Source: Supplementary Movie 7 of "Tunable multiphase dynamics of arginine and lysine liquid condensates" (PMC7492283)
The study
The authors mix positively charged homopolymers, poly-L-lysine (polyK) or poly-L-arginine (polyR), with negatively charged uridine nucleotides or poly-uridine RNA in buffer, so that liquid droplets form. They measure droplet properties and test how the two polymers behave together. There are no cells.

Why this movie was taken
It is one of a series in which polyR is added to ready-made polyK droplets at different UTP concentrations; here UTP is 3 mM. PolyK (15-30 kDa, 10% labelled with FITC, green) and UTP droplets settled for 2 h, then an equal amount of polyR of 50 residues (about 1% labelled with Dylight594, false-coloured purple/magenta) was added during recording. In this series polyK and polyR are each 6 mM by monomer. Single merged two-colour view, spinning disk confocal, about 1 s between frames; the printed clock runs from 0 to 199 s. Time 0 is the first frame with signal in the polyR channel. No scale bar is visible in the first or last frame.

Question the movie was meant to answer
After polyR is added at this UTP concentration, what happens to the droplets and where is each polymer over time?

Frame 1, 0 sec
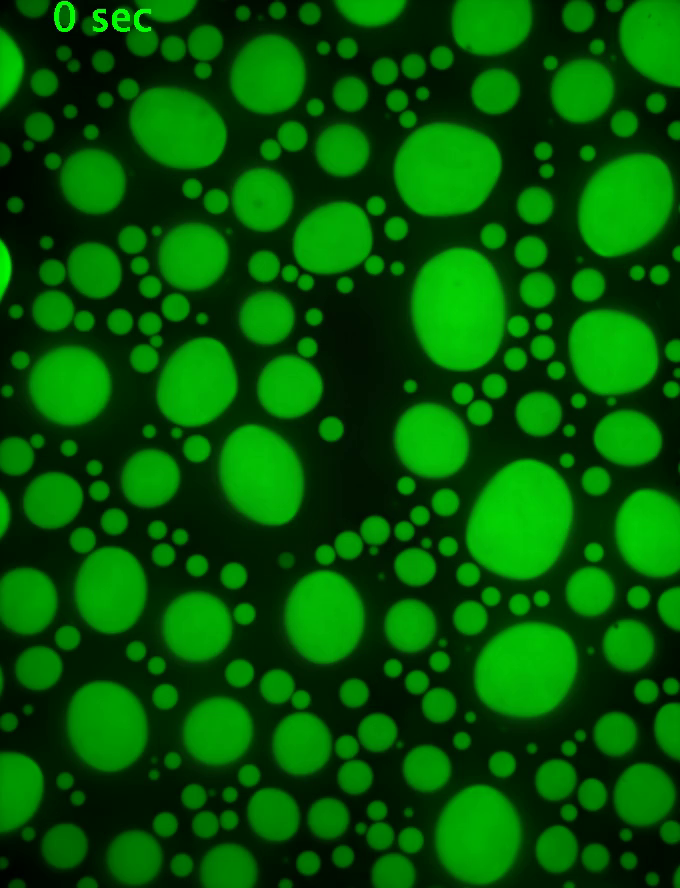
The droplets are cell-free complex coacervates: positively charged polyK chains and UTP, which carries up to four negative charges, attract each other and separate from the buffer into a polymer-rich liquid. Each UTP can bridge several lysines through weak, short-lived contacts, so the network holds together yet flows. The experiment asks what happens when polyR competes for the same UTP. Arginine's guanidinium group generally binds phosphate more strongly than lysine's amine and can also stack on uracil, so polyR could enter and mix, form a separate phase, or strip UTP from polyK and dissolve its droplets. At 3 mM, UTP's nominal charge (about 12 mM) is in excess over polyK alone but roughly matches both polymers together, so UTP may become limiting.

For now the polyK phase is intact. FITC-polyK is concentrated and nearly uniform inside smooth, sharply bounded droplets, with little in the surrounding dilute phase. Rounded outlines fit a liquid with surface tension; the larger ovals probably reflect earlier fusion and pinning to the glass during the 2 h of settling. The larger droplets' brighter signal may reflect their thickness rather than more concentrated polyK. PolyR is only just arriving: none is discernible in the merged view, and no droplet shows a response yet.

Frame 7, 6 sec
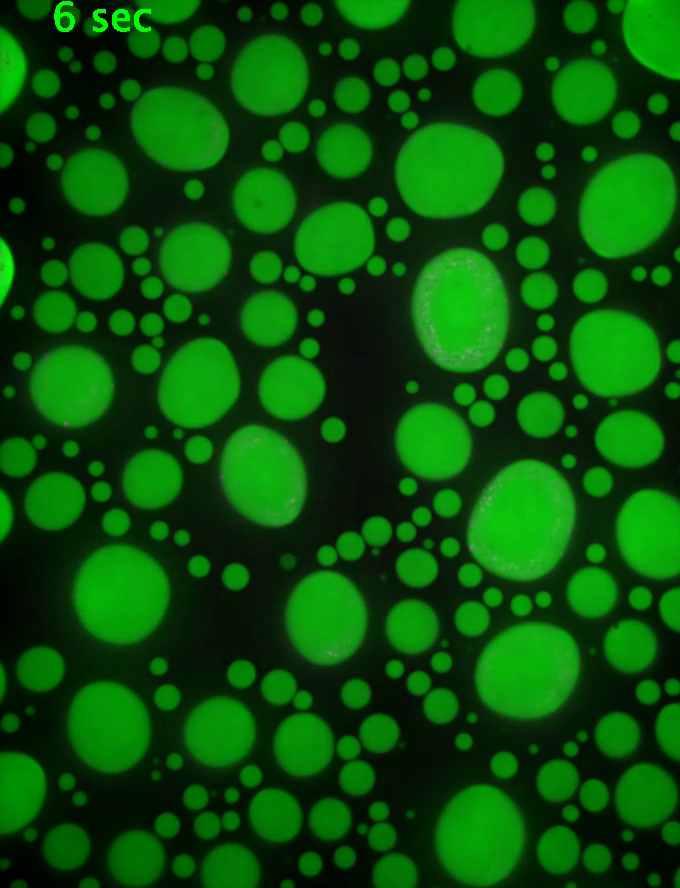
PolyR has reached the polyK droplets and is starting to condense with them. For the first five seconds the polyK phase hardly responds, then at 6 s pale specks appear in several of the largest droplets, mostly in a band near the margin with a clear centre. Their pale tone means polyR signal overlaps FITC-polyK. They are probably small polyR-UTP-rich domains forming at or just under the surface, where incoming polyR first meets concentrated UTP, although polyR droplets landing from above could look similar. Big droplets may respond first because they stand taller and meet the incoming polyR sooner.

The polyK phase still flows. Around 5-6 s, an oval droplet and its two neighbours merge, sweep up nearby small droplets, and become one rounder droplet within about a second, as expected of a low-viscosity liquid. Flow from the addition or polyR-altered wetting could have freed them from the glass. PolyK remains concentrated in the droplets, with no sign of widespread dissolution.

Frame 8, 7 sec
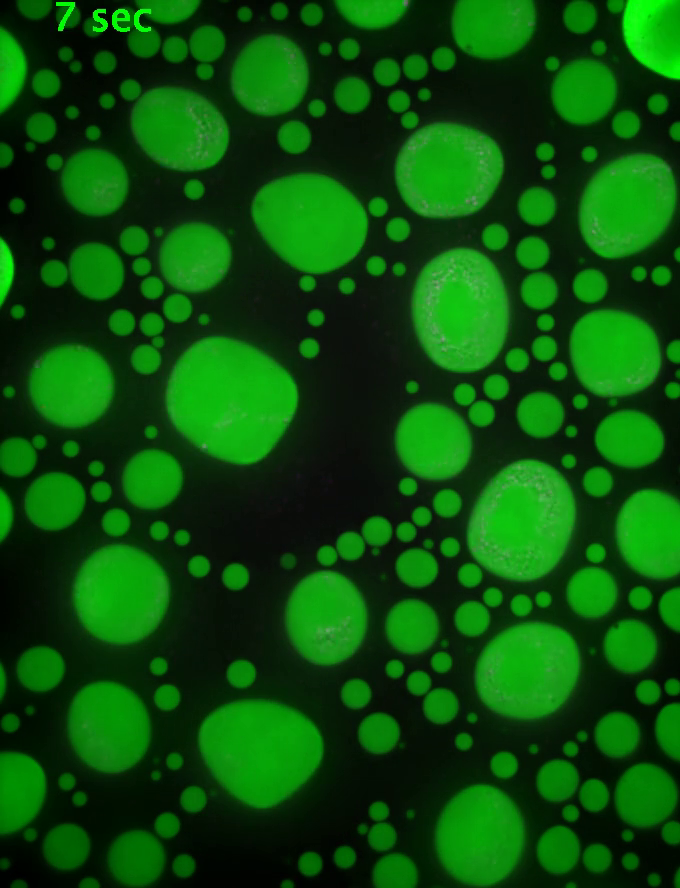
PolyR is condensing in more of the polyK droplets, and the response is still strongest in large ones. The marginal bands seen a second ago have become dense, foam-like fields of pale domains, and fainter specks now appear in medium-sized droplets, while the smallest still look clean. The centres stay clear, either because polyR has not penetrated that far or because the optical section cuts a dome whose upper, speckled surface lies above focus there. Both fit entry from the surface.

Fusion has also accelerated. At three sites, clusters of neighbouring droplets coalesce within one second into rounded triangles or squares. The emptied space around them therefore reflects merging rather than polyK dissolving. One product carries pale streaks across its interior, probably polyR-rich surface material caught along the seams where droplets joined. In the droplet at the corner of the field, brighter polyK liquid sweeps in around a dimmer core, probably because it has fused with a droplet outside the view. PolyR, or flow from its addition, may be triggering these contacts, but the angular outlines suggest that the products' edges are still held on the glass.

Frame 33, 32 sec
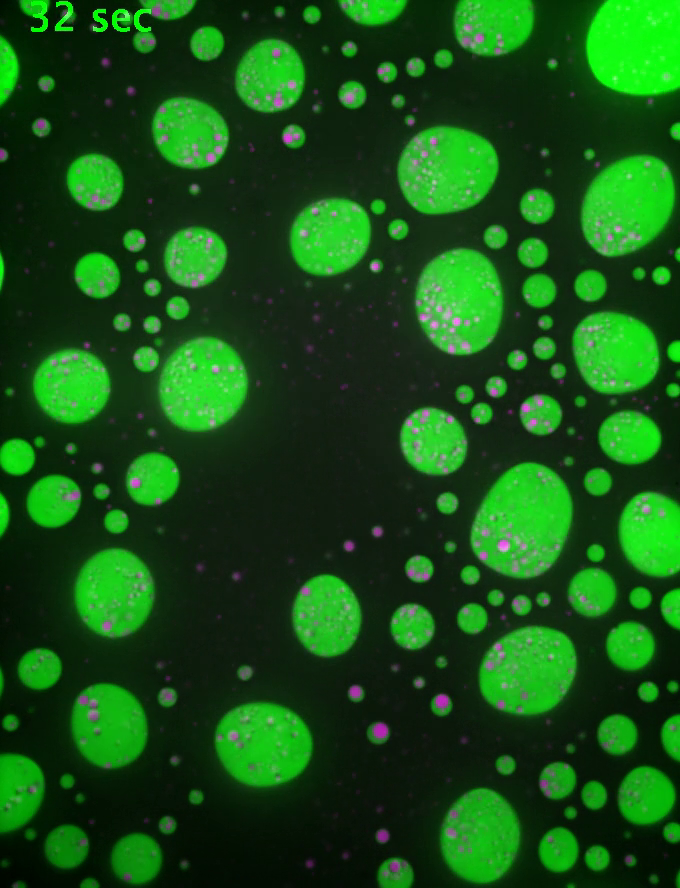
PolyR is now building a separate liquid phase while the polyK phase dissolves. Its fine specks coarsen into fewer, larger, rounded domains, probably by fusion. Their sharp edges and stronger polyR signal suggest that the two condensed phases do not mix freely. The polyK liquid circulates around them: in one of the largest droplets the clear centre closes by about 10 s, then a speck-free zone opens at one margin. Free polyR-rich specks also appear between droplets, after the first internal ones.

At about 13 s the bright corner droplet fuses with a dimmer neighbour, and their polyK contents blend within about 4 s, so polyK mixes readily with itself. Elsewhere polyK droplets shrink without visibly merging: their total area falls by roughly a quarter, the large squarish one loses about 40%, and some small ones vanish, leaving polyR-rich specks beside the cleared area. Some of this loss comes in one-second steps as a pinned edge lets go and the droplet rounds up, so footprint overstates dissolution. FITC-polyK in the surrounding solution has nevertheless begun to rise slightly since about 25 s. PolyR is probably drawing UTP away, leaving polyK too few partners. The surviving polyK phase looks brighter, perhaps because it is taller, more concentrated or less quenched.

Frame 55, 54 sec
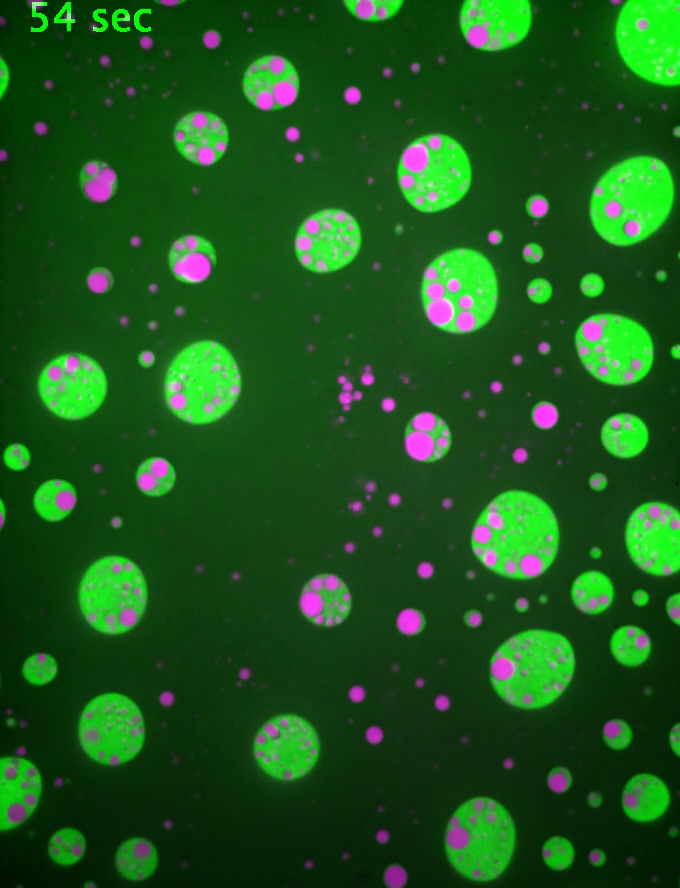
PolyR is pulling its phase out of polyK and taking over as the polyK phase dissolves. Inside droplets, the many fine polyR-rich domains have become a few large spheres, often near the margin. In one medium-sized droplet, several separate domains become essentially one within a few seconds, so fusion drives much of this coarsening, probably helped by continued polyR uptake and by shrinkage crowding the domains together.

FITC-polyK now rises across the surrounding solution as its droplets shrink, the clearest sign yet that polyK is being released. Several medium-sized droplets lose about half their area and many of the smallest vanish, while the largest shrink proportionally less, as expected from their lower surface-to-volume ratio. UTP loss to polyR probably drives this.

Some free polyR droplets are remnants: two wore polyK caps at 32 s, lost them and stayed in place. Others, clustered in the cleared area from about 47 s, had no polyK host there and probably settled from above.

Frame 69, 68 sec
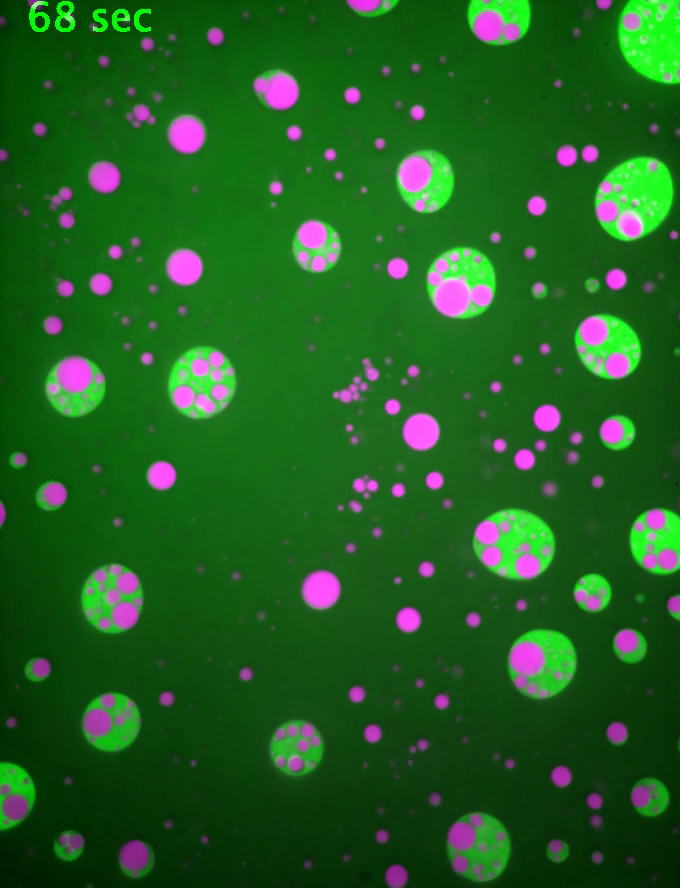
PolyR is completing the replacement of polyK in many medium-sized droplets. As polyK dissolves, the polyR-rich domains are pushed together and fuse, and the remaining polyK thins to a lopsided cap before disappearing. At least four hosts follow this course in about 5-12 s, each leaving one bare polyR sphere where it stood. Larger droplets lag but keep shrinking, and their fine specks fuse into fewer, bigger spheres. Pale crescents beside merging domains probably reflect movement between the two colour exposures, not mixing.

Released FITC-polyK raises the signal across the surrounding solution, most where many hosts have vanished, so polyK is leaving the condensed phase rather than merely relocating. This fits polyR taking the UTP, although the movie does not show UTP itself.

Clustered free polyR droplets change their arrangement yet hardly fuse, so firm attachment to the glass is unlikely to be the whole reason; shrinking hosts, by contrast, force their domains together. A new pair appears suddenly near the largest droplets, supporting continued arrival from above.

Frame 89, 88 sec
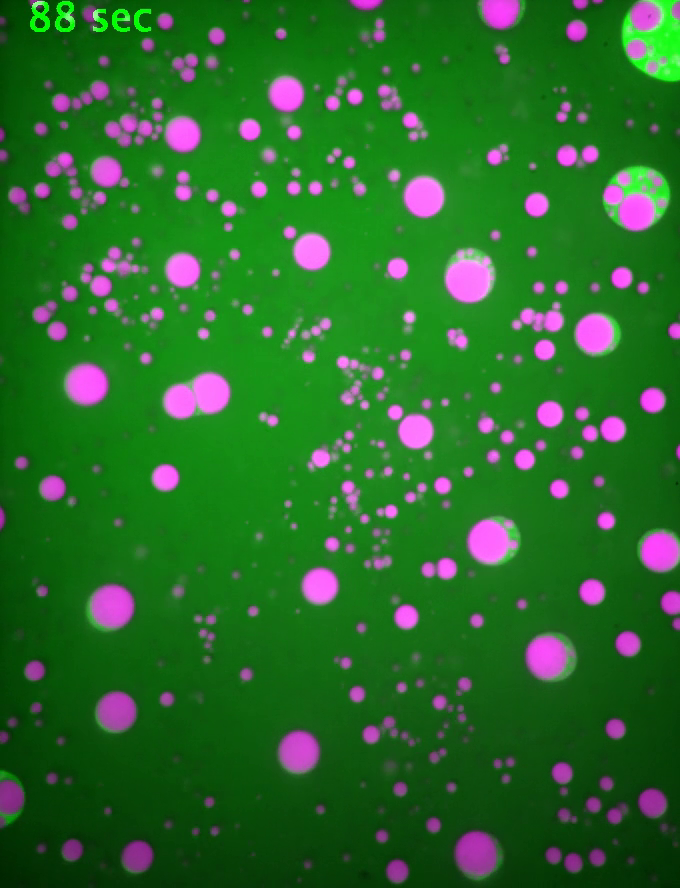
PolyR has now largely replaced polyK as the condensed phase. Nearly all medium and many large polyK droplets have dissolved to thin caps or bare polyR spheres. Substantial polyK phase remains mainly in the two biggest droplets and one at the field's edge, again fitting their larger reserve per surface area. FITC-polyK keeps rising in the surrounding solution, so its loss from droplets is real release, probably still driven by polyR taking UTP.

As each host shrinks, its polyR domains usually end as one. In several hosts, two or three large spheres become one within about 4 s, so the polyR phase is still a readily fusing liquid. One host instead leaves three touching spheres, of which two fuse; the last pair still touches unmerged, perhaps separated by a polyK film.

From about 75 s, clusters of small polyR droplets accumulate where no hosts stood, some blurred before sharpening. This strengthens the case for settling from above, so polyR probably also condenses with UTP in solution.

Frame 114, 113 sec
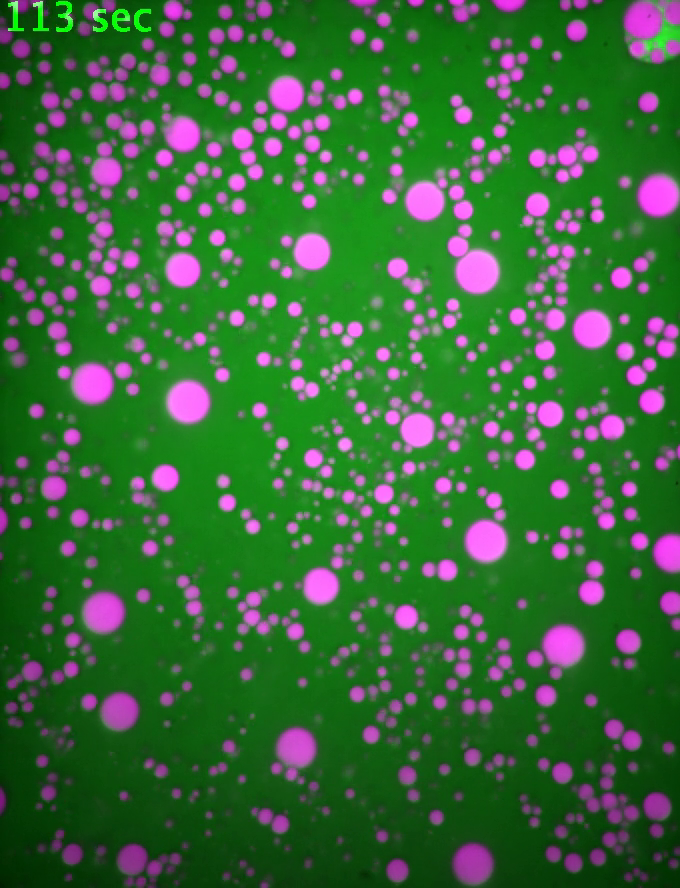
PolyR has almost finished replacing polyK: by 113 s only the largest droplet, in the corner of the field, visibly retains polyK phase, and it too is shrinking around its polyR domains. The second-largest host goes from foam to a bare polyR sphere in just over 20 s; its domains fuse by about 101 s, and the polyK left beside them thins to a narrow rim at 105 s and fades by about 110 s. FITC-polyK in the surrounding solution rises only a little further and levels off around 100 s, as expected with so little left to release.

The pair I thought might be held apart by a polyK film fuses at 93-95 s, after the polyK around it has faded, and rounds up within about 2 s. That fits a draining film but does not prove one; it does show that the polyR phase is still a mobile liquid.

The polyR phase now gains mainly through new small droplets. They appear across open solution, often blurred before sharpening, so they probably condensed above and settled. Many touch in chains without fusing, while most bare spheres barely change size, so neither fusion nor ripening has yet coarsened this population much.

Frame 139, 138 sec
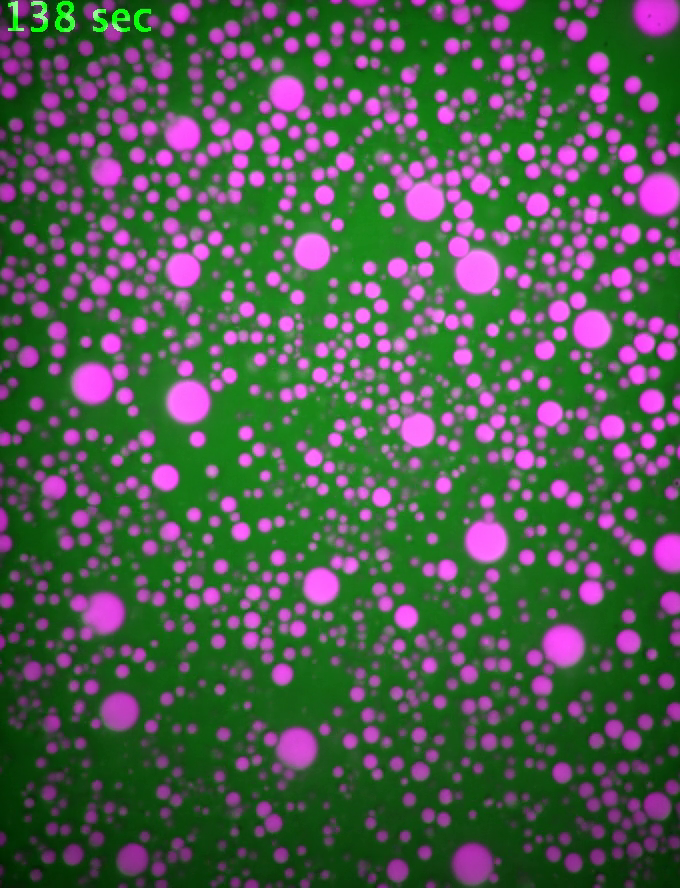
PolyR finishes replacing polyK: the last polyK-rich droplet, in the corner of the field, loses its remaining polyK between 113 and 126 s. Its polyR domains fuse as the polyK thins to a cap, leaving one polyR sphere. Even the largest reserve was therefore only delayed, and the polyK phase does not survive beside polyR here, consistent with polyR taking most of the UTP.

With no polyK phase left to supply it, FITC-polyK in the surrounding solution stops rising and dims somewhat. Released polyK is probably spreading into the liquid above, though bleaching could contribute.

PolyR droplets now crowd the glass. Many appear at nearly full size within about 4 s and others sharpen from blurs, so settling rather than growth in place dominates. Small droplets touch the large spheres without visibly merging, and those spheres hardly change size. Many small droplets also shift against one another from second to second, so firm attachment to the glass does not explain the lack of fusion. The polyR phase fused readily inside shrinking hosts, so a slowly draining film or repulsion between like-charged surfaces is a likelier barrier than hardening.

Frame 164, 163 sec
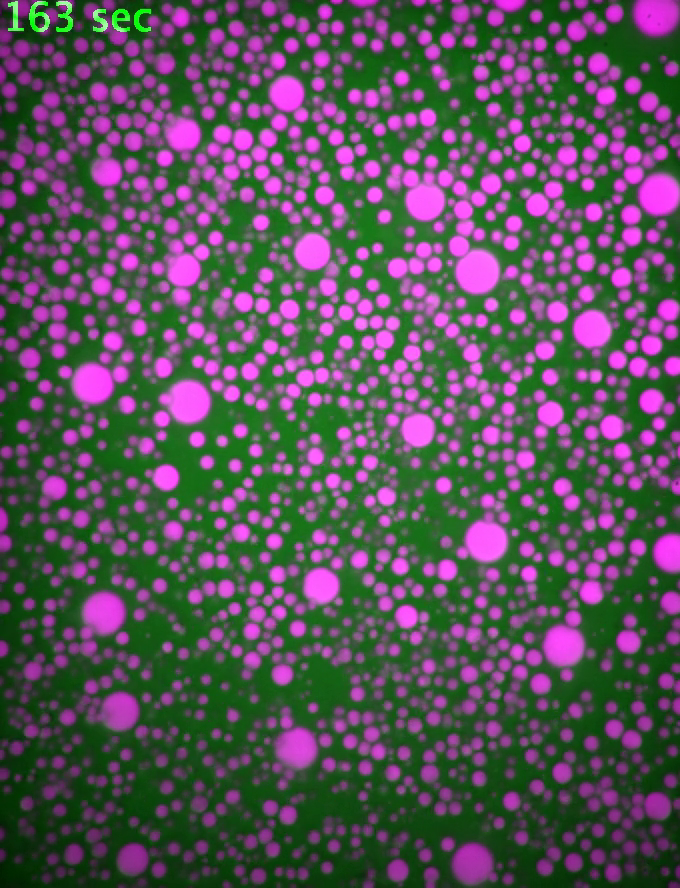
With the polyK phase gone, the polyR phase keeps accumulating, and it does so mainly in small droplets. More of them spread into open solution while blurred ones hover between them, so settling from above continues. The large spheres left by former polyK hosts hold their size and position, showing no detectable growth by ripening.

Small droplets keep shifting and rearranging over a few seconds, and most still touch without merging, which again points to a barrier between them, probably a slowly draining film or repulsion between similarly charged surfaces. Any fusion is rare and hard to prove. In one place a droplet arriving from above passes through an oval shape and becomes a larger round one within about 2 s, at 154-156 s, as a fusing liquid would. Several other apparent mergers are one droplet sinking into focus beside or over another, so they cannot be counted.

FITC-polyK around the droplets dims further and forms no new droplets, consistent with dilution into the liquid above plus bleaching. Released polyK apparently cannot regain enough UTP to recondense.

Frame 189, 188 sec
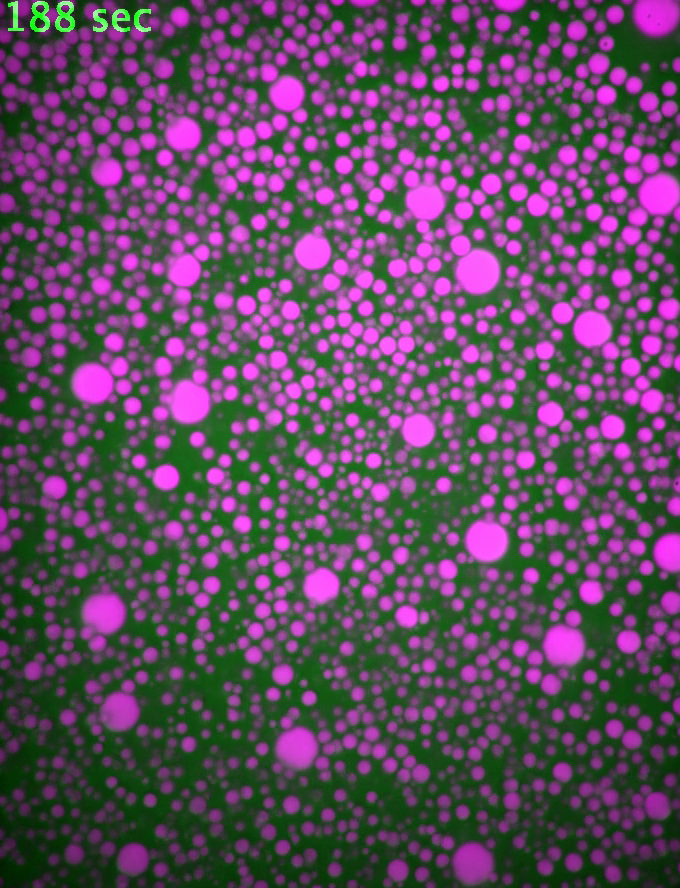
The system has settled into its end state as far as the phases go: polyR is the only visible condensed phase, and released polyK remains in solution. Small polyR droplets keep filling the remaining gaps, many still blurred above the focal plane, so settling continues and the layer is becoming crowded. FITC-polyK dims slightly more between them and no polyK-rich droplets return. The FITC signal inside the large polyR spheres is about 10-15% lower than in the solution beside them, so polyK is not concentrated in the polyR phase; out-of-focus light prevents saying how little it contains.

Crowding has not brought widespread fusion. Small droplets jostle and regroup over seconds, yet most keep their size. One medium-sized droplet stays against one of the largest spheres for the full 25 s without merging. Such lasting contact strengthens the case for a barrier, probably a slowly draining film or like-charged surfaces, although a small gap in height cannot be excluded. The large spheres left by former polyK hosts stay put and do not measurably grow, so neither ripening nor capture of their neighbours matters much on this timescale.

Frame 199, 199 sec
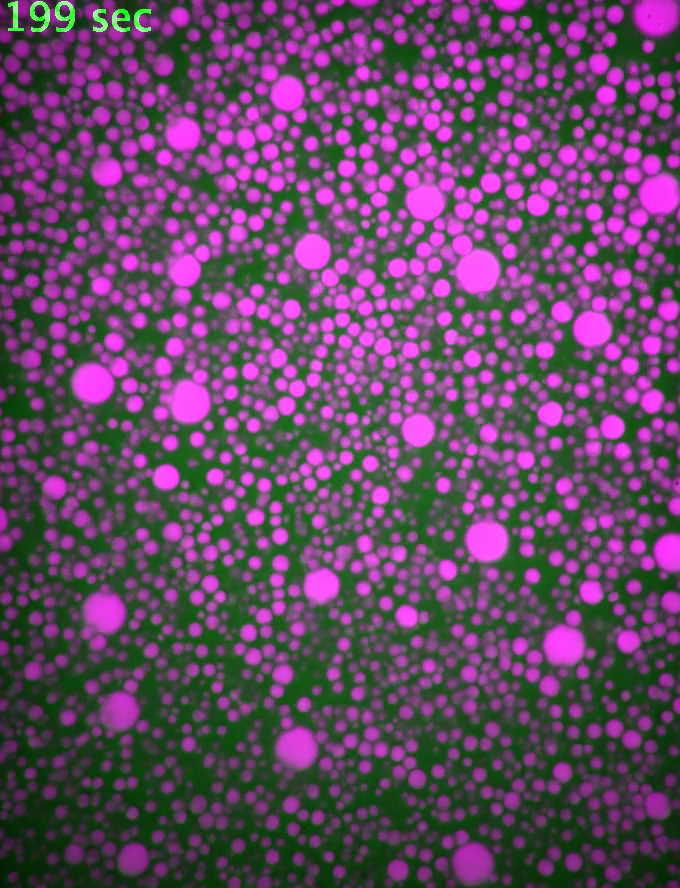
The phases do not change again in these last 11 s: polyR stays the only visible condensed phase, with released FITC-polyK spread dimly between its droplets. The polyR population itself is still not at equilibrium. Small droplets shift among their neighbours and blurred ones still lie between them, while the large spheres left by former polyK hosts keep their place and size. The medium-sized droplet beside one of the largest spheres is still unmerged, so whatever barrier or height gap separates them persists.

Overall, polyR entered the polyK droplets, formed its own phase inside them, and replaced them within about two minutes. UTP's nominal charge roughly matches both polymers, so simple charge counting does not explain why polyK lost completely. PolyR probably binds UTP tightly enough to leave too little free UTP for polyK to condense. The companion movies fit a dependence on UTP: polyK droplets are gone by about 50 s at 1.5 mM and almost gone only at 199 s at 4 mM. At 15 mM they persist for 308 s, but no polyR signal appears there, so whether both phases can coexist with more UTP remains open.

